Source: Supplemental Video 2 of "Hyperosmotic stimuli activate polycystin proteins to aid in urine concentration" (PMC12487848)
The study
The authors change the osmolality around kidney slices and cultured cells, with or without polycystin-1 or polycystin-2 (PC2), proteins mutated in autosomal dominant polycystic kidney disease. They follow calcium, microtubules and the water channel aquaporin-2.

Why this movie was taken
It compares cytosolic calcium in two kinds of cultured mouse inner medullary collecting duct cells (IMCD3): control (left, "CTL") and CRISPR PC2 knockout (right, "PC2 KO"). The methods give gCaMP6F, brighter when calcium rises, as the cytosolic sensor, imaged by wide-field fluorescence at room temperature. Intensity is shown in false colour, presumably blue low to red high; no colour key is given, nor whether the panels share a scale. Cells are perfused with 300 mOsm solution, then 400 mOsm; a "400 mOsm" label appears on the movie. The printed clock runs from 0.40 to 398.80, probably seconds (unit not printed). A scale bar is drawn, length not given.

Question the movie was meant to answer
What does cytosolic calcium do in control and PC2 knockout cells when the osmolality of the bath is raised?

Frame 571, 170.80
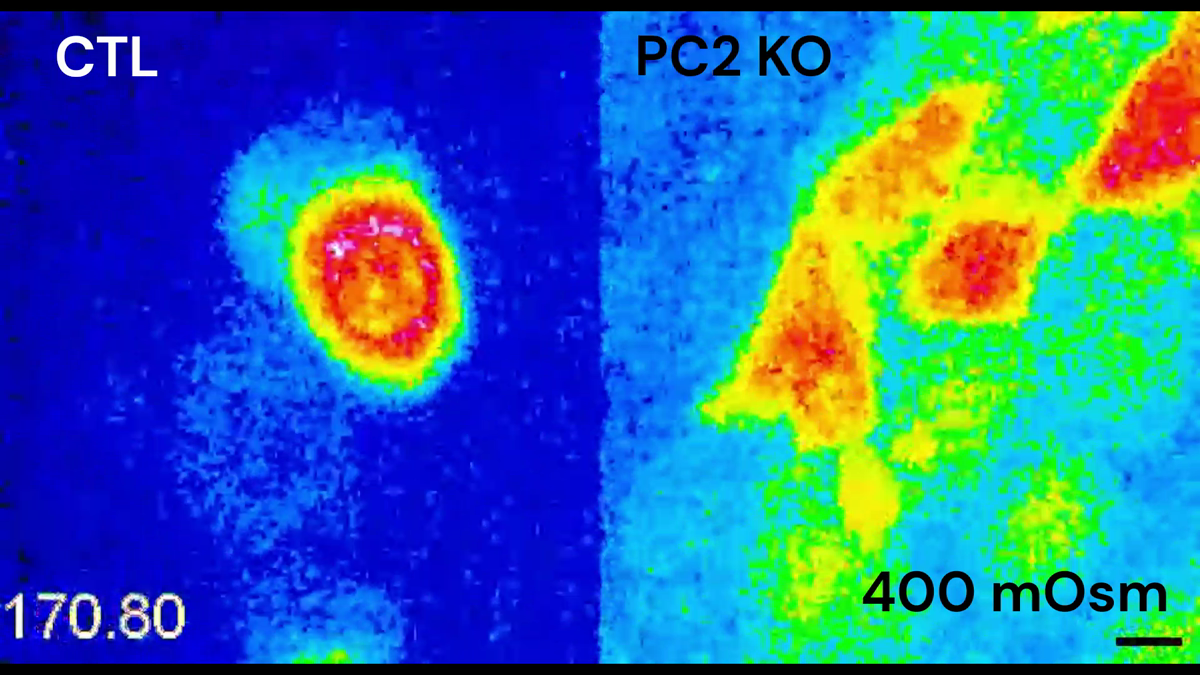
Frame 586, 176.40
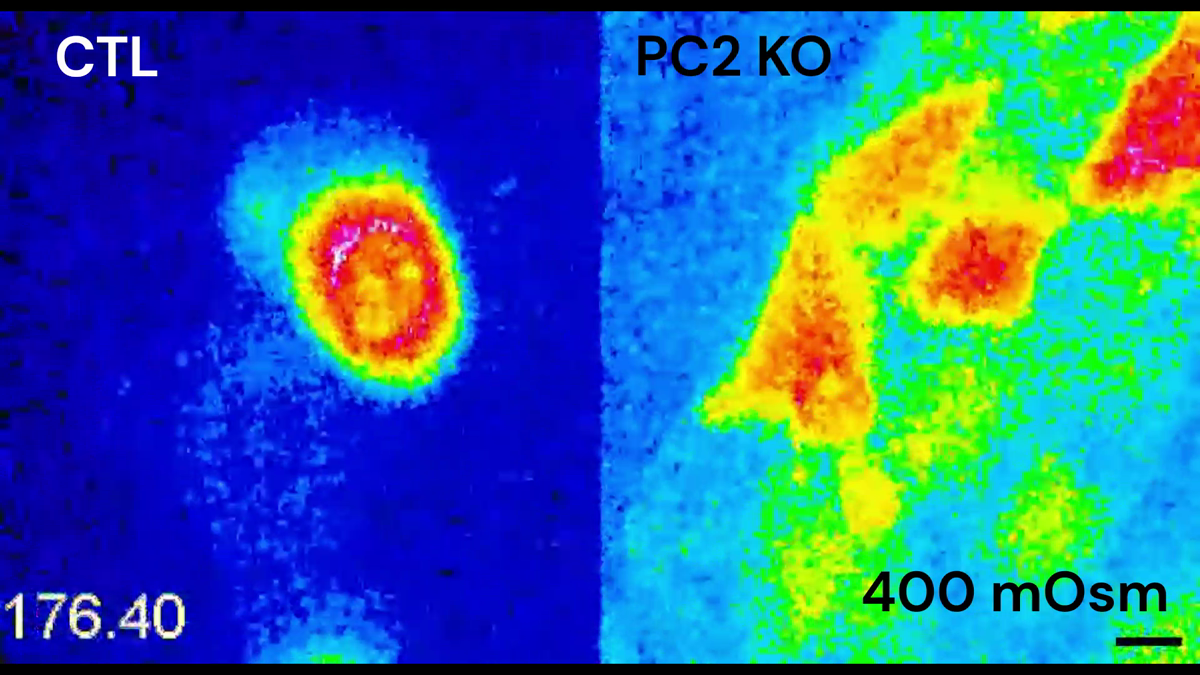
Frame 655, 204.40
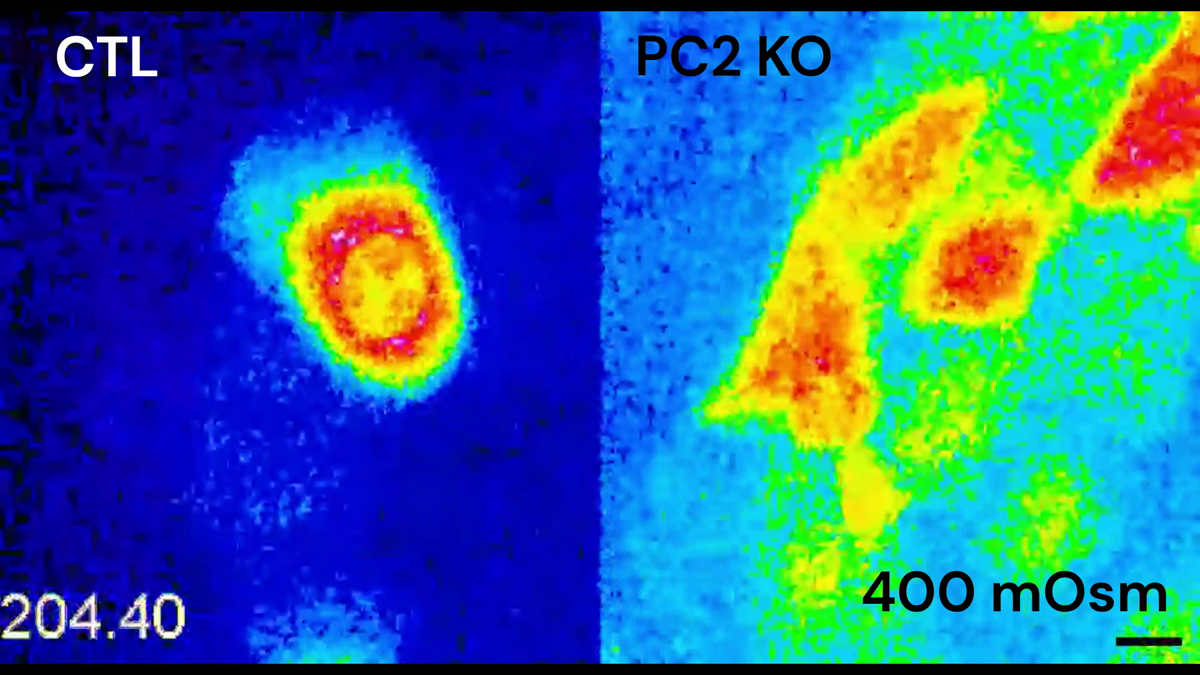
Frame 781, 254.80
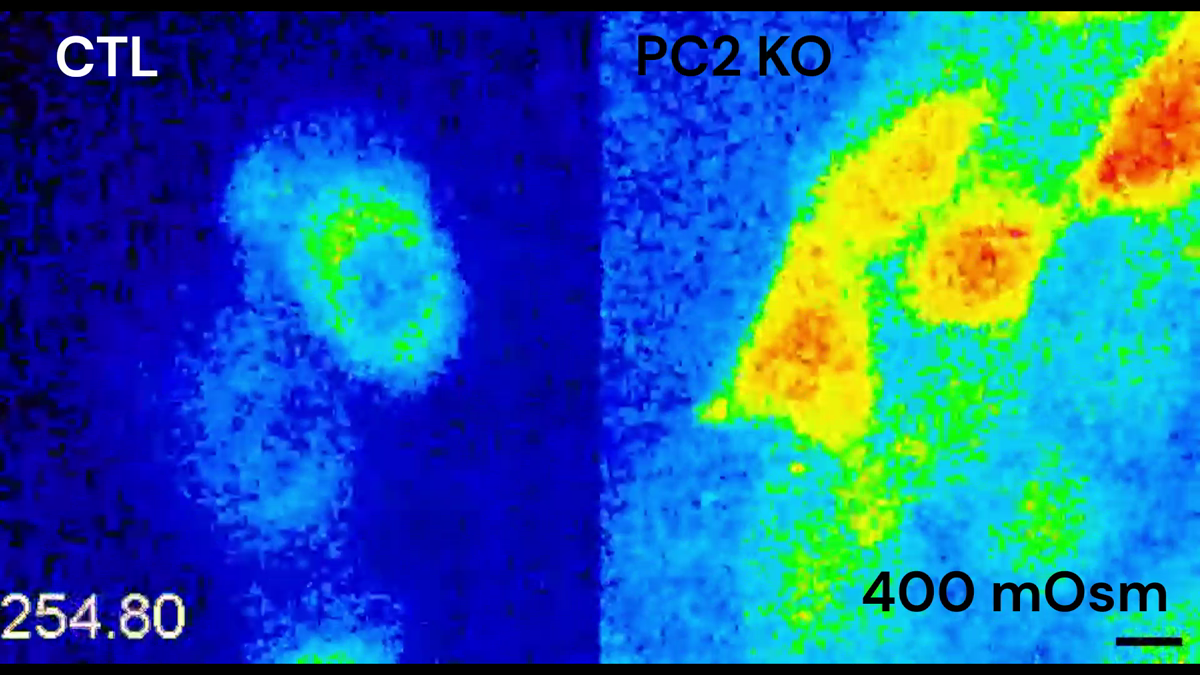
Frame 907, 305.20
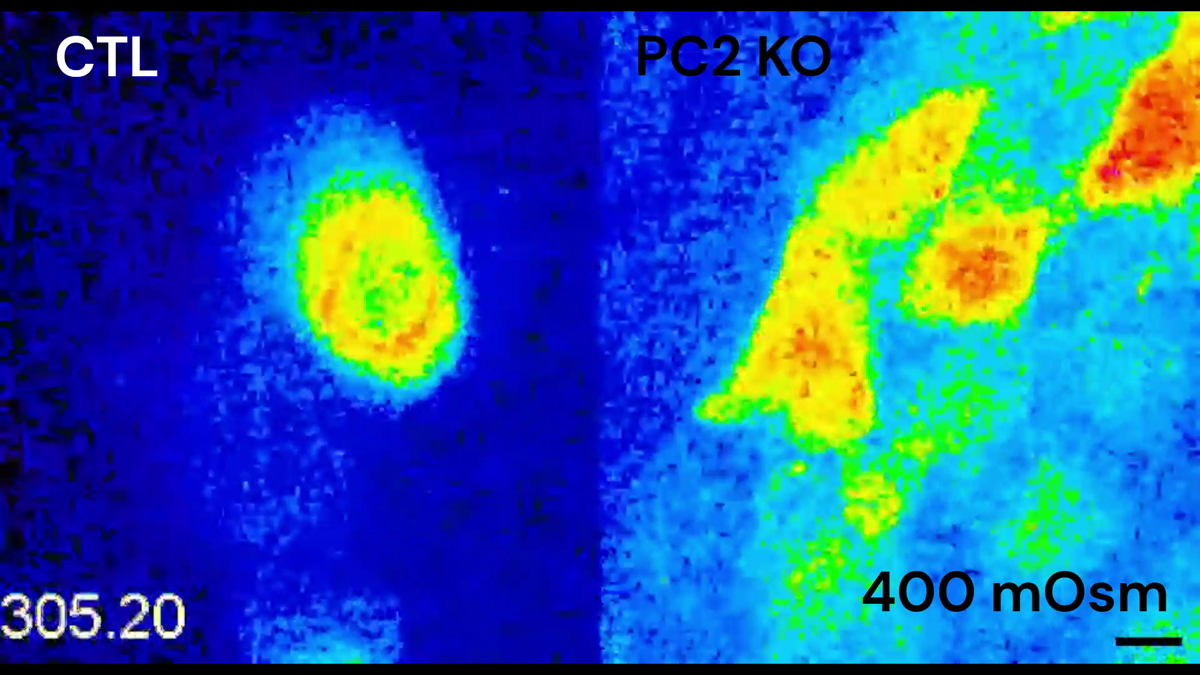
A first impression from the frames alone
The first ramp begins diffusely with the nucleus filling early, whereas later surges begin at one spot. Seen: at about 125 the ring stands out around a dimmer centre. By 136 and 148, as the ramp begins, ring and centre are nearly equal and no strong single origin is visible. The ring reappears only as the signal nears its high level (about 171). The second and third surges instead start as asymmetric patches and spread. Inference: the cell may change mode. A slow, spatially even load, such as distributed entry or store leak, may come first, and regenerative local release follows once stores or IP3 receptors are sensitised. PC2 could act in the first stage, the second or both, so a single 'response size' would mix two processes. The early filling of the centre could also be a thickness or focus change, or light from cytoplasm above and below the nucleus.

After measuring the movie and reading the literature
One cell's first calcium rise centred on nucleus
In one control kidney cell, the first calcium rise after the bath was made saltier brightened the area over the nucleus most and had no one-sided start, while the two later rises began at one patch of cytoplasm, but a neighbouring control cell's first rise started at a spot.

What is missing comes first. No confocal, nuclear-sensor, volume-dye or inhibitor data exist for this cell, there is no replicate, and the paper's two other movies cannot show the effect. The cause is untested.

What is seen is in one bright control cell. I inverted the false colour and compared the nucleus, a surrounding ring and outer cytoplasm. Before the first ramp the nucleus is 0.70 as bright as the ring; at clock 138-142 it is 0.91. That step is about three times larger than any other 8-s step outside the ramp (0.18 against at most 0.06). At matched ring brightness the ratio is 0.89 on this rise, 0.71 on its fall and 0.74 in surge 2, so a fixed colour scale cannot explain it; gamma, background and ROI changes leave it standing. The first ramp has no one-sided start (ring dipole 0.06-0.11), whereas both later surges, 2 of 2, start from the same lower-left patch (0.34 and 0.30; maps). The reader's contrast is therefore confirmed here, except that the first onset is centre-weighted rather than even.

Several measurements limit it. The apparent 2.4-s nuclear lead shrinks to 0-1.6 s with another scaling, and surge 2 shows a similar small lead. The nucleus gains more than the ring in 6 of 7 windows, including a small rise before the 400 mOsm label, so centre weighting is a difference of degree and not unique to the osmotic response. A smooth dome fits as well as a sharp nuclear disc, so calcium above or below the nucleus, or a thicker cell, cannot be separated from nuclear calcium. A dim neighbouring control cell rises at about 208, and supplied frame 685 shows a spot: only 1 of 2 control cells starts without one. Defocus is unlikely, since blur would raise the outer-to-ring ratio, which fell.

The paper plots whole-cell F/F0 and AUC for IMCD3 and proposes PC2 release sustained by InsP3 receptors, from HEK knockouts. I found no nuclear or origin analysis in what I read. The nearest opened work, PMC7253181, describes punctate and diffuse release in the opposite order; PMC3599436 reviews nuclear calcium and warns of indicator artefacts.

I rate centre-weighted real calcium at 0.65, true nuclear origin at 0.2 and a change of mechanism at 0.15. Nothing links either pattern to PC2. It is a modest lead from one cell.

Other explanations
A) Calcium rise in cytoplasm above or below the nucleus, seen through it: about 0.4, not excluded; the dome fit is as good as the disc.
B) Rounding or thickening: about 0.2. For: half-maximum area shrinks slightly, and a smooth dome fits. Against: N/R returns to 0.72 by 230-238 with the bath still at 400 mOsm; the signal itself rises two-fold.
C) Focus shift: about 0.05; blur gives the wrong sign for outer/ring, and neighbours' brightness shows no step at 130-145. Background steps lie near 65-70, 86 and 173.
D) Colour table, background or gamma: under 0.05. Saturation matters only about 185-200.
E) GCaMP moving between compartments: unlikely over about 8 s and reversible; not tested.
F) A missed focal trigger: about 0.2. The upper-left lobe rises at about 126-131, before the cell body, but flickers independently; the neighbour cell's spot start makes this more credible.
G) Entry from the edge: the outer zone never led the nucleus in ramp 1, which disfavours it; no calcium-free test on this cell. The paper's calcium-free response was in C2C12.

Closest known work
Nearest opened: PMC7253181, Lock & Parker 2020 (passages): punctate and diffuse modes of IP3-evoked calcium in one cell. Same: two spatial modes. Differs: puffs first, diffuse later, within one rise, by TIRF; here the order is reversed and across events. PMC12487848 (source, opened): two-step PC2-then-InsP3R model, no spatial analysis found. PMC3599436 (passages opened): review of nuclear calcium machinery, warning that indicator distribution can fake nuclear gradients; no osmotic or PC2 data in the passages read. Openings only, not opened: PMC8467696 and PMC1950097 (nuclear calcium follows or mirrors cytosol), PMC10497751 (collecting-duct oscillations with vasopressin/Epac). What is left as new: one osmotically stimulated IMCD3 cell whose first rise is centre-weighted and whose later rises share a cytoplasmic origin. Searches covered open-access titles and abstracts only.

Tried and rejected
Withdrawn after re-checking: 'the nucleus leads by 2.4 s in ramp 1 only' (depends on scaling, and surge 2 also shows 0-1.6 s); 'the excess matches the nuclear outline' (disc and dome fit equally); 'later surges lack nuclear weighting' (weak weighting in surge 2). Rejected: global focus blur; colour table, gamma, background; N/R step near 278-282 as a nuclear event, as the outline was shifting; upper-left lobe as proven origin. KO regions give only a weak control, with no rise to compare.

